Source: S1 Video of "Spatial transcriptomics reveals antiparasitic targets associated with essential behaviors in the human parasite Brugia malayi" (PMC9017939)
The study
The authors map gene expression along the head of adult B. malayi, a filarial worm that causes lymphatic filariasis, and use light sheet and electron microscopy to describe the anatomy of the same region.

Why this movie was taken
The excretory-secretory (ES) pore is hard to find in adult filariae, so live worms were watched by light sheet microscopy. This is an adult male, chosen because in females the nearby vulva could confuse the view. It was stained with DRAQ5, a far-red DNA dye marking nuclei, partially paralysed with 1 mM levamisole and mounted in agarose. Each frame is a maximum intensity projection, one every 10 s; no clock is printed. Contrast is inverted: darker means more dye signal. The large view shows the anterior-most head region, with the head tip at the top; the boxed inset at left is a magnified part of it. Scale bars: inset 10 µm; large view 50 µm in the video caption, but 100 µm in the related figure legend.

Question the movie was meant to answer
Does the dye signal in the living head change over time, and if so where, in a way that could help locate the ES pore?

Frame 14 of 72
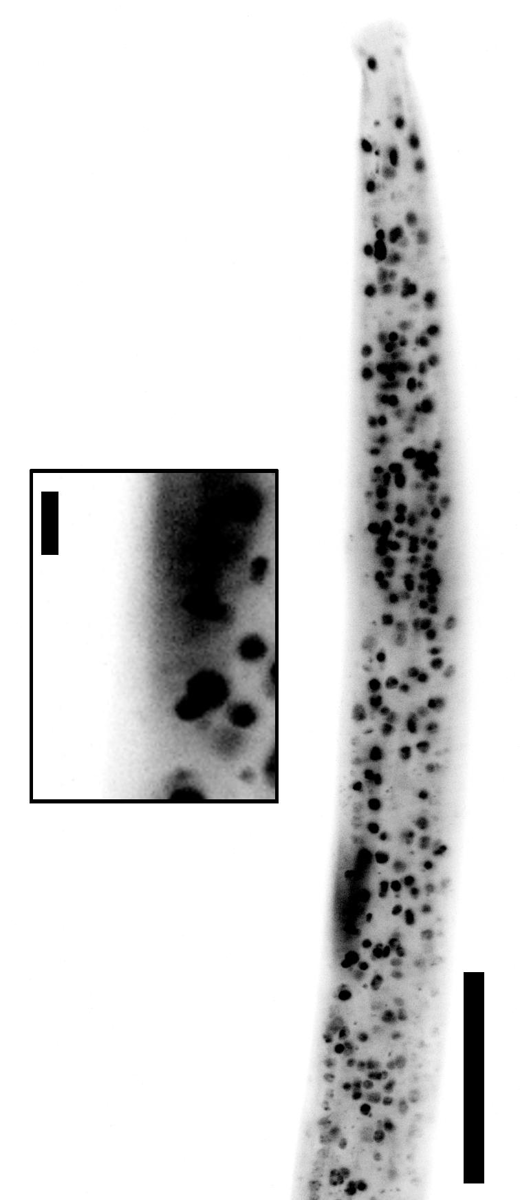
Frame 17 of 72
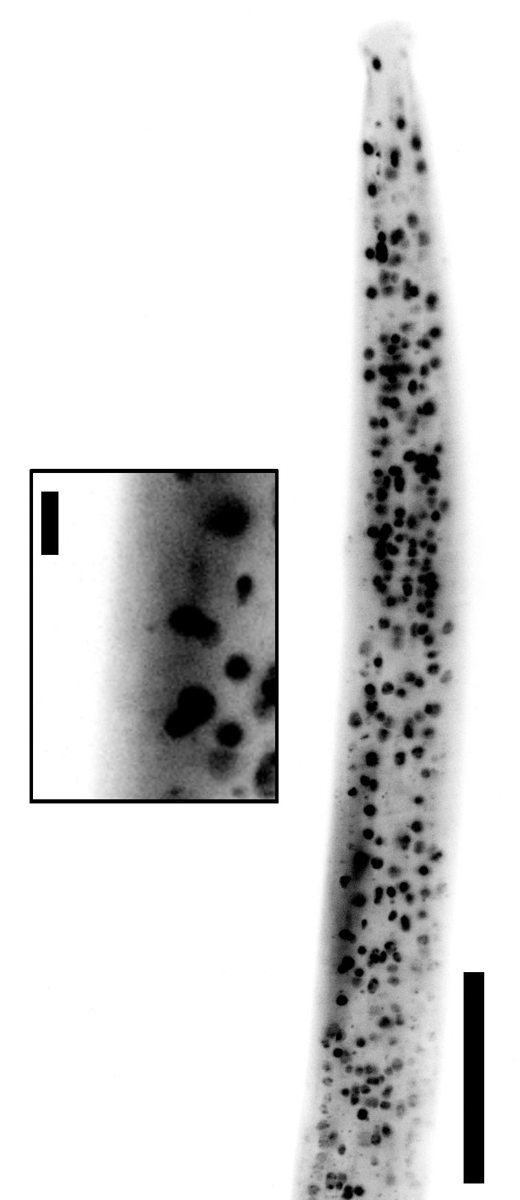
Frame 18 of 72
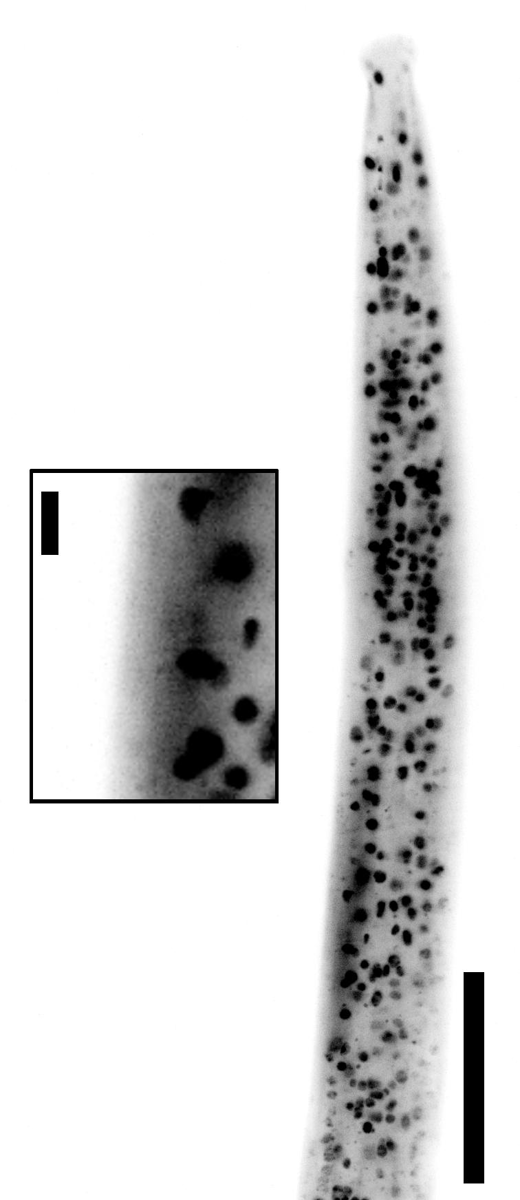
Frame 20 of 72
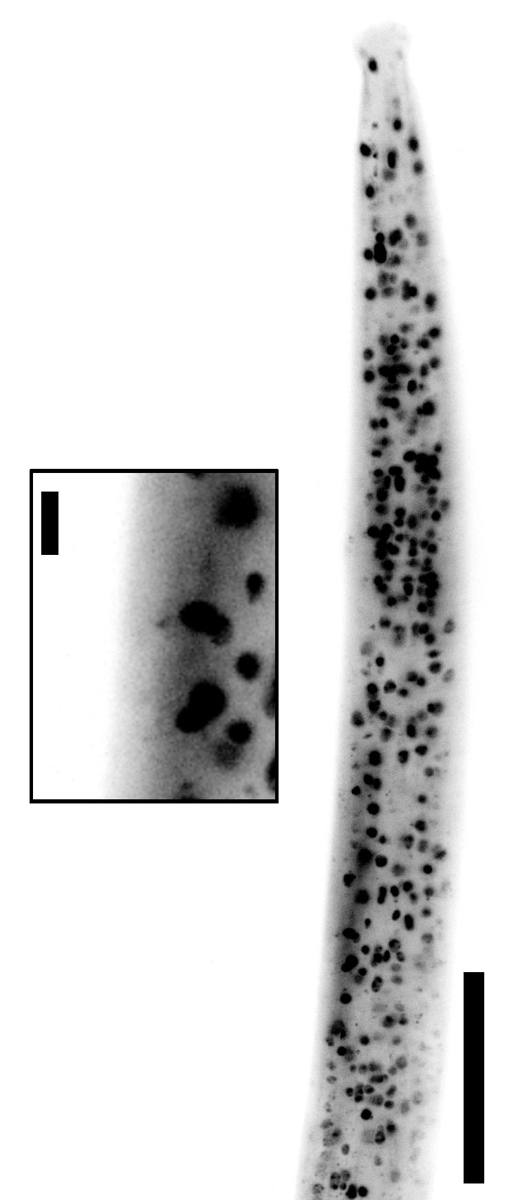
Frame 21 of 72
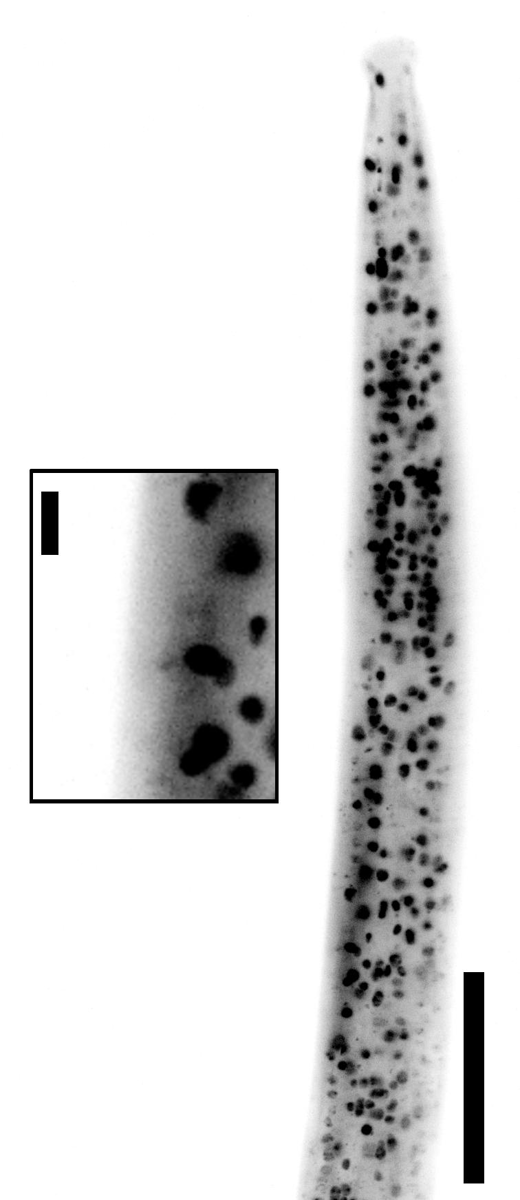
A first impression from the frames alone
Released dye runs lengthwise along the flank and hardly crosses toward the midline. Seen: the cloud starts as a lengthwise strip with a fairly definite inner border beside the inner nuclei. It then extends toward head and tail, while the midline nuclei stay unobscured. Inference: a longitudinal compartment channels it, such as a hypodermal chord or a space under the cuticle beside muscle. Alternatively, secretion left the worm on the viewer-facing side and is trapped as a film between cuticle and agarose, which would give no plume in profile.

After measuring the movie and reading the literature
Dye burst stays in one flank, spreads lengthwise
In one live, partly paralysed filarial worm, dye that suddenly appeared beside the presumed excretory pore spread along one flank for over a minute while its edge facing the middle of the body moved only a few micrometres; whether it lay just inside or just outside the worm cannot be settled from this movie.

What is missing comes first. The movie is a maximum projection of one worm with one strong event, so depth cannot be tested, and the one indirect test of whether the dye is inside came out ambiguous.

The observation itself holds. Between frames 13 and 14, one 10 s step, dye signal in the left flank near the presumed excretory-secretory pore jumps from background to about 90 levels above it, with the rest of the head unchanged. The strip is at first about 35 µm long and lies roughly 3 to 17 µm in from the outline. Within a minute it is about 113 µm long, reaching headward and tailward. In 6 of 6 bands measured along the body the inner border moves at most 3.1 µm by frame 20, and at most 4.3 µm by frame 24, so it creeps but does not sweep across. At a fixed level above the tissue on both sides, lit length grows from 81 to 146 µm while the border goes from 19 to 20 µm. A weak haze does reach the midline. Clear midline nuclei mean little alone, because dye dimmer than midline tissue would be hidden.

The interpretation is only partly supported. A lengthwise layer inside the worm fits the shape and the position of the signal. Nuclei inside the strip brighten more than their neighbours (n=5), but after subtracting the local surround only 2 of 5 do so, and later they are no different from others. A film outside the cuticle should creep round the body as easily as along it, yet grooves could guide it. The body cavity, or an effect of projection on the border, also remain possible. Nothing here identifies a cord, canal or cell.

'Released dye' is also untested. The cloud is centred about 17 µm headward of the pore nipple, and carries about nine times the visible signal of vesicle plus nucleus. As it fades, the flank loses about a third of its summed signal while the whole-width sum does not fall, so spreading and loss may both contribute. Cause is unknown: a normal pulse, or damage from water wash, levamisole or laser.

The source paper says stain condensed in a large cell and was cleared from the worm. Its Fig 2B shows only the later, smaller event, from the same worm after an unmarked splice; that one also lengthens without widening. Fig 3C and Fig 5A add no dye data. The searches found no account of this spread. The unprojected stacks would decide.

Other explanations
1. External film between cuticle and agarose on the viewer-facing side (~20%). For: the paper says stain is cleared from the worm; flank total falls by about a third; contour shifts; nuclear contrast test ambiguous. Against: a free film should creep round as readily as along, but 6 of 6 bands hold. Lengthwise grooves (SEM wrinkles, a check, perhaps from drying) could channel one.
2. Leak into the pseudocoelom (~15%). For: internal, spreads lengthwise, weak haze across. Against: an open cavity should fill across; muscle or gut might wall it.
3. Projection/display effect on the apparent border (~15%). For: maximum projection, saturation, brighter tissue inward. Against: same contrast at a level above both backgrounds. Drift, focus or gain is excluded for onset: head percentiles unchanged at frames 13-14.
4. Cause, separate from route and untested: normal pulse versus damage by water wash, levamisole or laser. The visible vesicle plus nucleus holds ~48k excess units, the frame-14 cloud ~436k, so emptying of visible vesicle signal alone does not suffice. The halo and nipple reappear by frames 20-28, against lasting rupture.

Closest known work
Nearest: PMC9017939 (source, opened): same event in the video, described as condensation and clearance. Left as new: the measured lengthwise spread with a nearly static inner border, in one event.
PMC10319439 (passages read): filarial ES system as one large cell with bridge, vesicle and pore, with bipolar canal extensions in microfilariae; a candidate route, no dye flow in adults.
PMC6912704 (passages read): elongated anisakid excretory cell with lengthwise duct; fixed tissue, other nematodes.
PMC3101188 (passages read): lateral chords of B. malayi are syncytial; no dye transport.
PMC7557474: search abstract only; C. elegans excretory canal review.
Searches in checks found no report of this in a filarial flank.

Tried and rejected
- Nuclear uptake as proof of an internal position: raw gain positive, ring-corrected gain 2 of 5, late gain not different; downgraded.
- 'Total signal does not fall': true only for whole width; the flank loses about a third; withdrawn.
- Diffusion coefficients: a fit ignoring projection favoured one-dimensional spread, but a projection-aware isotropic model also leaves no midline signal, and neither fits well (rms 18-23 and 30-33); none claimed.
- Contour shift to detect external dye: similar in both clips.
- First flank profile had too few pixels; Gaussian fits fail late.
- Two different worms in the two clips: rejected.

